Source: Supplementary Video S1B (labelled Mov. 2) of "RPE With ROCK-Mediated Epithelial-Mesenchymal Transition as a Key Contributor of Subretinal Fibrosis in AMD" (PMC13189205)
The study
The authors ask which cells give rise to subretinal fibrosis in neovascular age-related macular degeneration, and test the role of the kinase ROCK, using mice with laser-injured eyes and cultured human retinal pigment epithelium (hRPE) cells.

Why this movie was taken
It follows live hRPE cells in a 24-well dish. They were cultured in medium with 10 ng/ml TGF-β2, a factor used to induce epithelial-mesenchymal transition; Ripasudil (30 µM), an inhibitor of ROCK1 and ROCK2, was added 24 h after TGF-β2. A companion movie shows TGF-β2 stimulation. Single panel, greyscale, apparently transmitted light with no fluorescent marker, on an inverted Keyence microscope. Images were taken every 30 min for two days. The red clock appears to be hours:minutes and reads 20:30 to 48:00 in the usable frames; its zero point, and so when the drug went in on this clock, is not stated. No scale bar.

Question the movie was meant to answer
What happens, if anything, to the shape and arrangement of TGF-β2-treated hRPE cells over time with Ripasudil?

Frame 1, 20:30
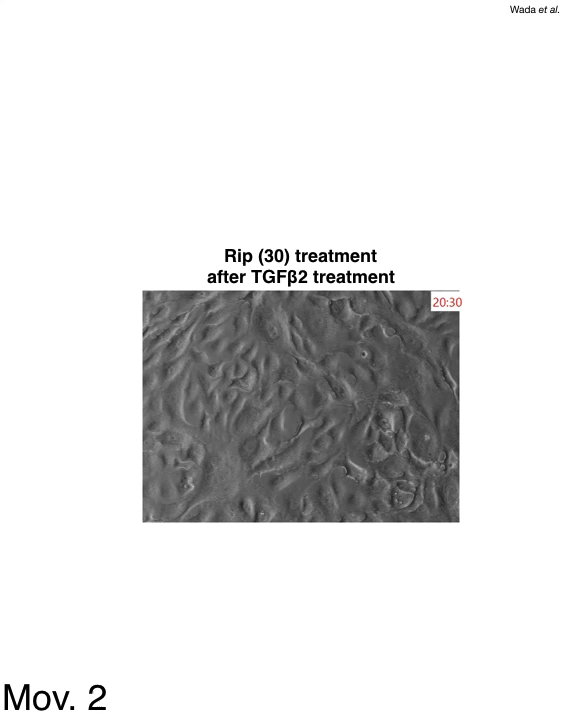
Retinal pigment epithelium normally forms a single sheet of polygonal cells behind the photoreceptors, held together by cadherin junctions and a belt of cortical actin. In other work, TGF-β2 signals through Smads and Rho to loosen this organisation: the cells elongate, build stress fibres and matrix, and become fibroblast-like. ROCK, downstream of RhoA, raises myosin II activity by phosphorylating its light chain and inhibiting the phosphatase that would reverse this, and through LIM kinase it stabilises actin. Ripasudil should therefore lower contractility, and the experiment asks what that does to cells already exposed to TGF-β2.

At 20:30 the hRPE cells form a crowded, nearly continuous layer without a regular cobblestone pattern. Spindle-shaped cells run side by side in streams in one corner, while more compact, oval cells fill the middle and very flat, spread cells lie between them. Elsewhere, small groups have sharp, raised borders, perhaps where cells pull on or overlap their neighbours. This mixture fits a partial mesenchymal shift, but shape alone cannot prove it, since cultured RPE can be heterogeneous without TGF-β2. The companion TGF-β2 movie follows these same cells on the same clock from 0:00 to 20:00; in it they thin and draw out into streams, and the field of view jumps after 19:30, as if the dish was handled. Ripasudil was therefore probably added around 20:00, and this image is more likely an early response than a pre-drug baseline.

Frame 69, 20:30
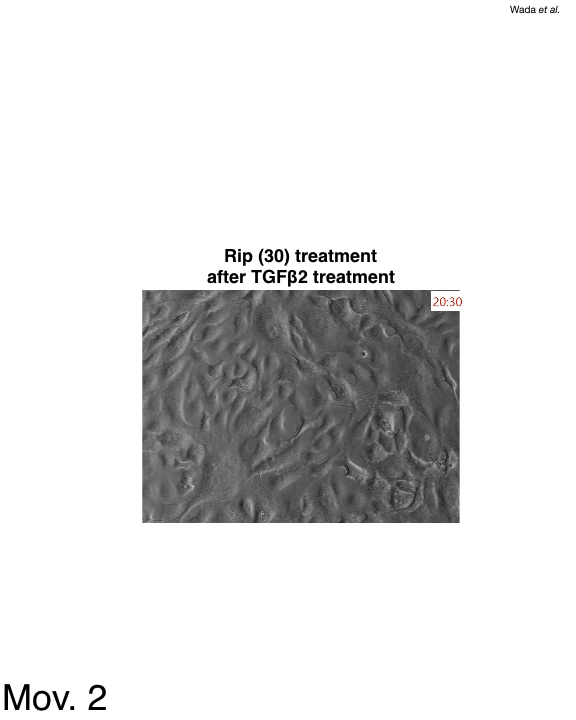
The hRPE cells change shape abruptly between 20:00 and 20:30, probably as Ripasudil first acts. The clock steps back to 20:00, the last image of the TGF-β2 companion movie, and then returns to 20:30; landmarks such as the tall cell in the raised group show that these are the same cells, although the field has moved. At 20:00 most cells are thin and drawn out, fanning across flat neighbours with faint borders. Half an hour later many cell bodies stand out as shorter, separate mounds, and the shading between them is about 1.6 times stronger. Losing actomyosin tension along a spindle would let it shorten while its edges thin around the nucleus, and this can happen within minutes. The moved field means the dish was probably handled, so fresh medium or altered lighting across the well could account for part of the stronger contrast.

Beside the raised cell group, fine straight lines converge on the end of an elongated cell. They could be actin-rich processes, retraction fibres or folds in a layer under tension, and without an actin or myosin marker I cannot choose between them. If they depend on ROCK-driven contractility, they should slacken or disappear as the inhibitor acts, as should the sharp borders of the raised groups.

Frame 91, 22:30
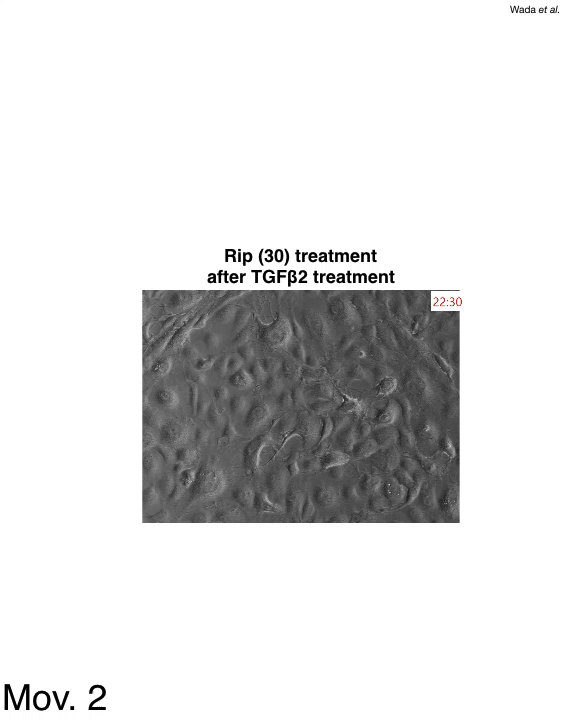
The hRPE cells keep rearranging quickly, as expected if actomyosin tension has fallen. Over the first hour the raised group loses most of its sharp borders, although two of its cells stay as tall mounds. Many narrow central cells broaden, leaving their nuclear regions as separate rounded bumps amid thin, spread cytoplasm. The layer as a whole flattens only a little, its shading relief falling about 6%, so cells mainly spread at their edges. The first half hour brings the largest change and later steps are smaller. Such speed suggests cytoskeletal remodelling rather than reversal of the TGF-β2 gene programme. In ARPE-19 cells another ROCK inhibitor similarly enlarges the attached area and lengthens the outline (PMC11426248).

The response is uneven. The elongated cell beside the raised group draws into a compact, branched body with thin processes; in other cells, ROCK inhibition can leave such processes because myosin-driven retraction is weakened. A neighbouring pair keeps sharp edges that become more curved, and the corner stream remains aligned, so tension or overlap probably persists locally.

The dish was probably handled just before, around 20:00, so Ripasudil is the likely cause. Medium exchange could still contribute, because no parallel TGF-β2 dish continues past that time.

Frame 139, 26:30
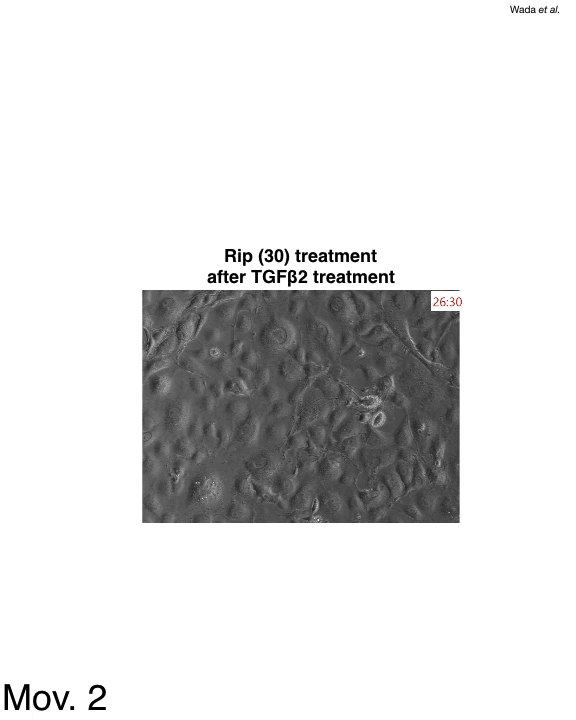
The hRPE cells keep broadening, now slowly. The curved pair loses its sharp edges by about 24:30, so the local tension or overlap I inferred there was temporary. By 26:30 many central cells appear as separate nuclear mounds in thin cytoplasm, crossed by fine, branching processes. This fits weak myosin-driven retraction, though it is not a restored cobblestone epithelium.

Elongated cells persist: the corner stream loosens but stays aligned, and a long strand stands out at the opposite upper edge. Next to the branched cell, the tall cell at the centre of the former raised group pulls in its edges at 23:00 and is compact by 23:30, leaving a smooth, sharply rimmed clearing around it that is still there at 26:30. It stays compact for about three hours, longer than a typical mitosis, so it has probably lost adhesion, perhaps while dying; rounding also shows that contraction may not be fully abolished everywhere. Nearer the corner stream a smaller cell condenses between 24:30 and 26:00 into a small round body.

Nothing changes abruptly around 24:00 and the field does not shift then, which favours drug addition near 20:00.

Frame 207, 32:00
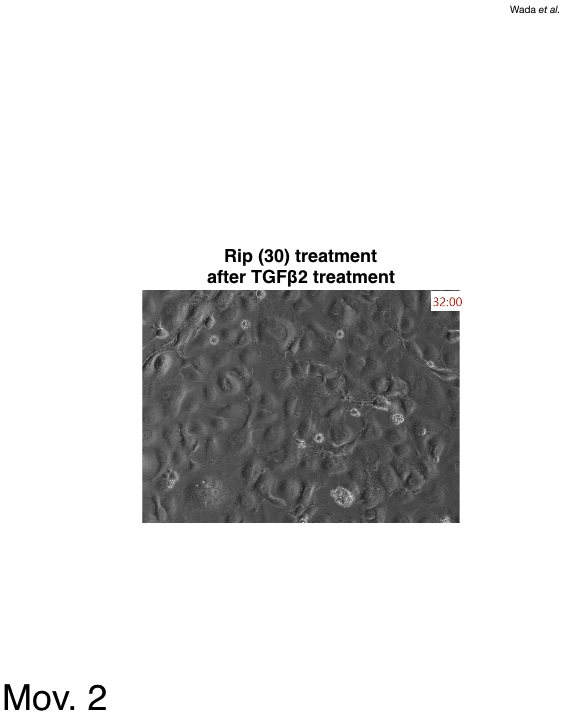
Some hRPE cells now divide while a few others probably die, and most of the sheet stays low and spread. Close pairs appear at 27:30 in the centre, at 29:00 near the upper strand and at 29:30 near the corner opposite it, and each opens into flat cells within half an hour; the first was a single mound at 27:00. These are most likely mitoses. Mitotic rounding and cleavage normally use RhoA and actomyosin (PMC3763371), so enough contractility remains to divide, perhaps through kinases other than ROCK.

Other cells do not re-spread. The rounded neighbour of the branched cell turns coarsely granular by 30:30, which makes death more likely. Near the top, cells curl into crescents at 29:00 and 30:00 and each becomes a compact body within half an hour that persists. A large granular cell moves in from beyond the lower edge between 31:00 and 32:00, so it is loosely attached. If the granularity is apoptotic blebbing, which can depend on caspase-cleaved ROCK1 (PMC8087448), some of that activity may escape the drug.

Lost adhesion, TGF-β2, the drug or routine turnover could each explain the losses; in other RPE cultures ROCK inhibition reduced apoptosis (PMC8004718) or, at high dose, increased it (PMC11426248). The clearing beside the branched cell stays open and the rest of the sheet is continuous. Branching processes and the corner stream persist, the long strand thins, and cobblestone packing has not returned.

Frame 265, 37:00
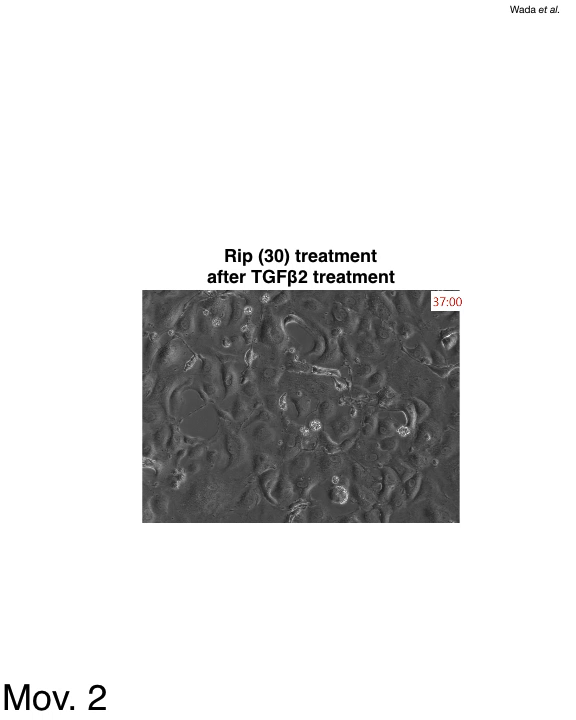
The hRPE sheet opens two larger gaps, adding to the small clearing already present beside the branched cell. From 34:00 cells left of centre bow into arcs around two smooth, textureless areas that look like bare dish, and these merge as the gap widens to 37:00. A second gap opens near the top at about 35:00.

A cell probably divides as the left gap forms. A rounded pair sits there at 34:30, was not visible at 34:00, and by 35:00 has re-spread as two angular cells bridging the space. The bridge then withdraws to one side, trailing a thread that thins by 37:00. Rounding and pull-back of this cell may have helped open the gap, although the neighbouring arcs appear slightly earlier.

Curved free edges suggest that bordering cells are still under tension, from residual myosin activity or elastic recoil after adhesions fail. Elongated cells below the top gap, and an arched cell at the clearing, also regain sharp edges, so the earlier relaxation is not uniform or permanent. Fluid-filled domes or extremely thin cells remain alternatives for the smooth areas.

The large granular cell compacts without re-spreading and sheds a small body by 35:00, consistent with death. The corner stream loses much of its alignment.

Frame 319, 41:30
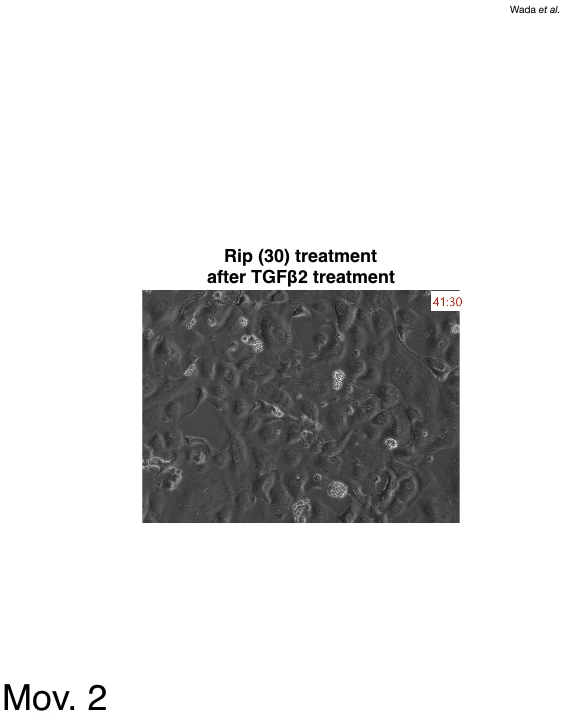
The hRPE sheet keeps losing individual cells, while its flat survivors close some gaps but not others. Below the top gap, two neighbouring cells with sharp edges shorten between 37:30 and 40:00 into two compact granular bodies, which sit together by 41:30. So their regained sharp edges were probably early detachment, not recovered mesenchymal tension. A small spindle below the left gap rounds into a granular body by 39:30 in the same way. The central rounded pair disintegrates into ragged remnants by 40:00, which supports death over division for those cells. Rounding needs only adhesion loss or residual myosin activity, perhaps through kinases other than ROCK.

The arched cell bordering the clearing beside the branched cell relaxes by 38:30 and the clearing, open since 23:00, is no longer evident, so spreading neighbours probably covered it, though a collapsing fluid dome would look similar. The left gap loses its crossing thread yet stays open, and its edge becomes more angular as cells reposition. The top gap also persists. Most cells remain low and broad, without cobblestone order, and death cannot be pinned on Ripasudil without a parallel control.

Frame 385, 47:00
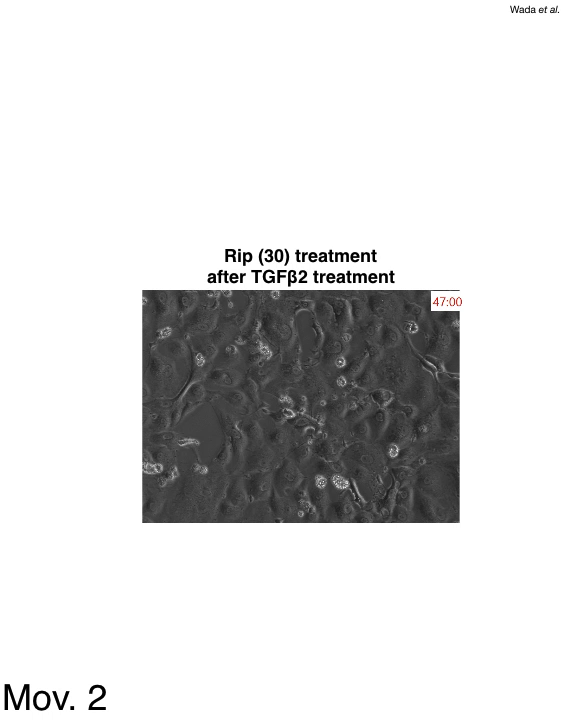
The hRPE sheet goes on losing cells at scattered sites while most cells stay low and broad and the gaps do not close. Several cells follow the same path: a flat cell narrows into a sharp-edged spindle, then shortens into a granular body. Beside the remnants of the central pair, one is flat at 41:30, spindle-shaped by 42:00, compact by 46:00 and ragged at 47:00. At the left gap, the lower border cell pulls into an isolated rod by 44:00. This repetition strengthens the reading of sharp edges as early detachment, probably leading to death. Narrowing needs only failing adhesion with elastic recoil or residual myosin activity.

The granular pair below the top gap separates into two small bodies by 44:00 that never re-spread, so they are probably shrunken corpses. The left gap stays open without clearly enlarging, and the top gap becomes a long oval with tense-looking borders. Next to the large granular cell, a neighbour rounds into a second granular body by 45:00 while another narrows into a rod, bordering a smooth area. Cobblestone order has not returned, and without a parallel control, drug toxicity cannot be separated from TGF-β2 or culture stress.

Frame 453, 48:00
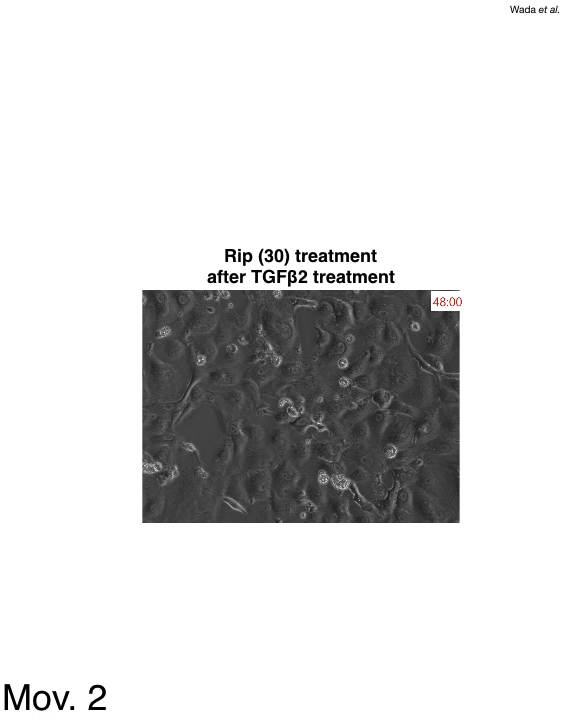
The hRPE sheet ends the recording still losing cells at its free edges, while most survivors stay low and broad. At the top gap, the thin curved cell border along one side lets go within the hour and the gap loses its oval outline, with a bar-like cell across its upper end. That fits recoil of a cell under tension when its attachments fail, and supports the reading of those borders as tense, though active retraction is also possible. A flat area near the lower edge now contains a sharp-edged spindle, the first step of the path other cells took toward granular bodies; its fate is unseen. The rod in the left gap shortens but stays tethered by a thin thread to a granular body.

Over the whole movie, rapid shape change within half an hour of the probable drug addition gave way to broad, spread cells, some divisions, then patchy detachment and probable death, without cobblestone order returning. The same cells had drawn out into streams under TGF-β2 before 20:00, so the timing favours reduced ROCK-driven tension as the cause of the early change. Without a parallel TGF-β2-only dish, the late losses have no clear cause, and shape cannot show that the mesenchymal state reversed.

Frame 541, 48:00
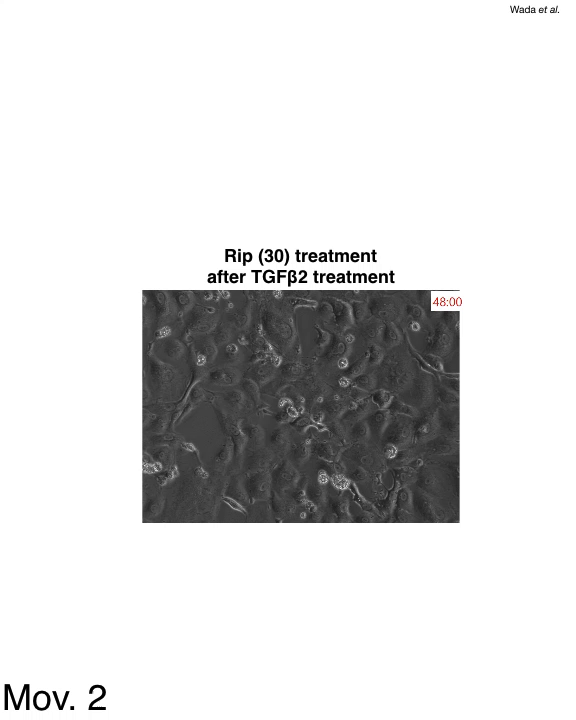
The hRPE sheet has not moved on: the clock still reads 48:00 and every cell, gap and granular body is where it was, so this is the same moment held at the end of the recording. It cannot be read as the sheet reaching a stable state or as cell loss stopping.

The spindle near the lower edge and the tethered rod in the left gap therefore have unknown fates, and whether the flat survivors would have closed the remaining gaps is also open. What the movie leaves is a mostly low, broad, still irregular layer with scattered, probably dying cells. A matched TGF-β2-only control, with junction, myosin and death markers, would be needed to separate ROCK inhibition from culture stress and to test whether the mesenchymal state changed.

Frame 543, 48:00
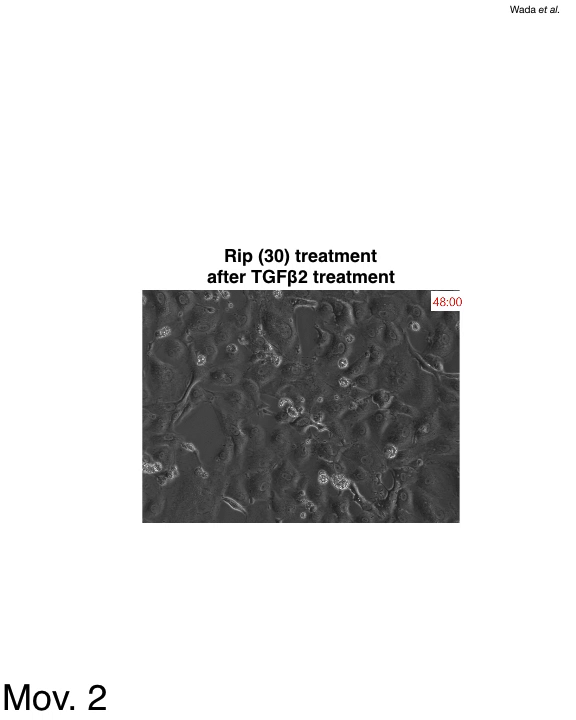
The hRPE sheet shows no further change: the clock still reads 48:00, and the gaps, the lower spindle, the tethered rod and the granular bodies all keep their shape and place. This is the same recorded moment again, so it adds no evidence about whether the surviving cells are stable, still detaching or about to close the gaps, and the earlier conclusions stand as they were.

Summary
Retinal pigment epithelium balances myosin-driven tension against adhesion to neighbours and dish. In other work, TGF-β2 shifts this balance towards elongated, contractile cells partly through RhoA–ROCK, which Ripasudil blocks. The companion movie shows these same cells thinning into streams under TGF-β2 until 20:00, when the dish was probably handled to add the drug. By 20:30 many cells are shorter, separate mounds; within another hour the raised group settles, and by 26:30 most cells are broad, with mounded nuclei and fine branching processes, as expected if tension falls. This speed suggests cytoskeletal remodelling more than reversed gene expression.

From about 23:30 some cells round up without re-spreading, while others divide (27:30–34:30). A clearing opens beside one detaching cell at 23:00 and is gone by 38:30, probably covered by spreading neighbours; larger gaps open around 34:00–37:00 and persist. Rounded and granular bodies increase until about 35:30 and then stay numerous, as several cells narrow into sharp-edged spindles and become granular bodies, probably dying. Residual tension, elastic recoil and failing adhesion could all contribute.

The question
The movie answers this partly. The hRPE cells change from thin, drawn-out cells (20:00) to a mounded, crowded layer (20:30), then to a broad, less aligned sheet (22:30–32:00), then to a patchy sheet with gaps and scattered granular bodies (37:00–48:00). Some elongated cells remain, and regular cobblestone packing never returns. The shape change begins within half an hour of the probable drug addition and nothing changes abruptly at 24:00, so lower ROCK-driven tension is the likely cause of the early response. The exact addition time is not stated, and handling the dish could contribute. The companion is a before-record of the same field, not a parallel TGF-β2-only dish, so the late cell loss cannot be assigned to Ripasudil, and shape cannot show that mesenchymal identity reversed.

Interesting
1. Repeated route to detachment. Several cells narrow into spindles, then become granular bodies (37:30–47:00). Adhesion may fail before death, even if ROCK is inhibited. I am fairly sure of the sequence, less of death. Caspase and membrane-integrity dyes with adhesion and phospho-myosin imaging, across Ripasudil doses with and without TGF-β2, would test this.

2. Division continues. Rounded pairs at 27:30, 29:00, 29:30 and 34:30 re-spread within half an hour, so rounding and cleavage probably still work with ROCK inhibited, perhaps through other kinases. Confidence is fairly high for division, low for mechanism. A chromatin label with phospho-myosin imaging would test this.

3. Gaps with different fates. The clearing beside the branched cell lasts about 15 hours and disappears by 38:30, while the left gap remains at 48:00. Local survivor spreading may determine closure, but smooth areas could be fluid domes, since RPE transports fluid. Confidence is moderate for bare dish. Membrane labelling with confocal height imaging would distinguish these.

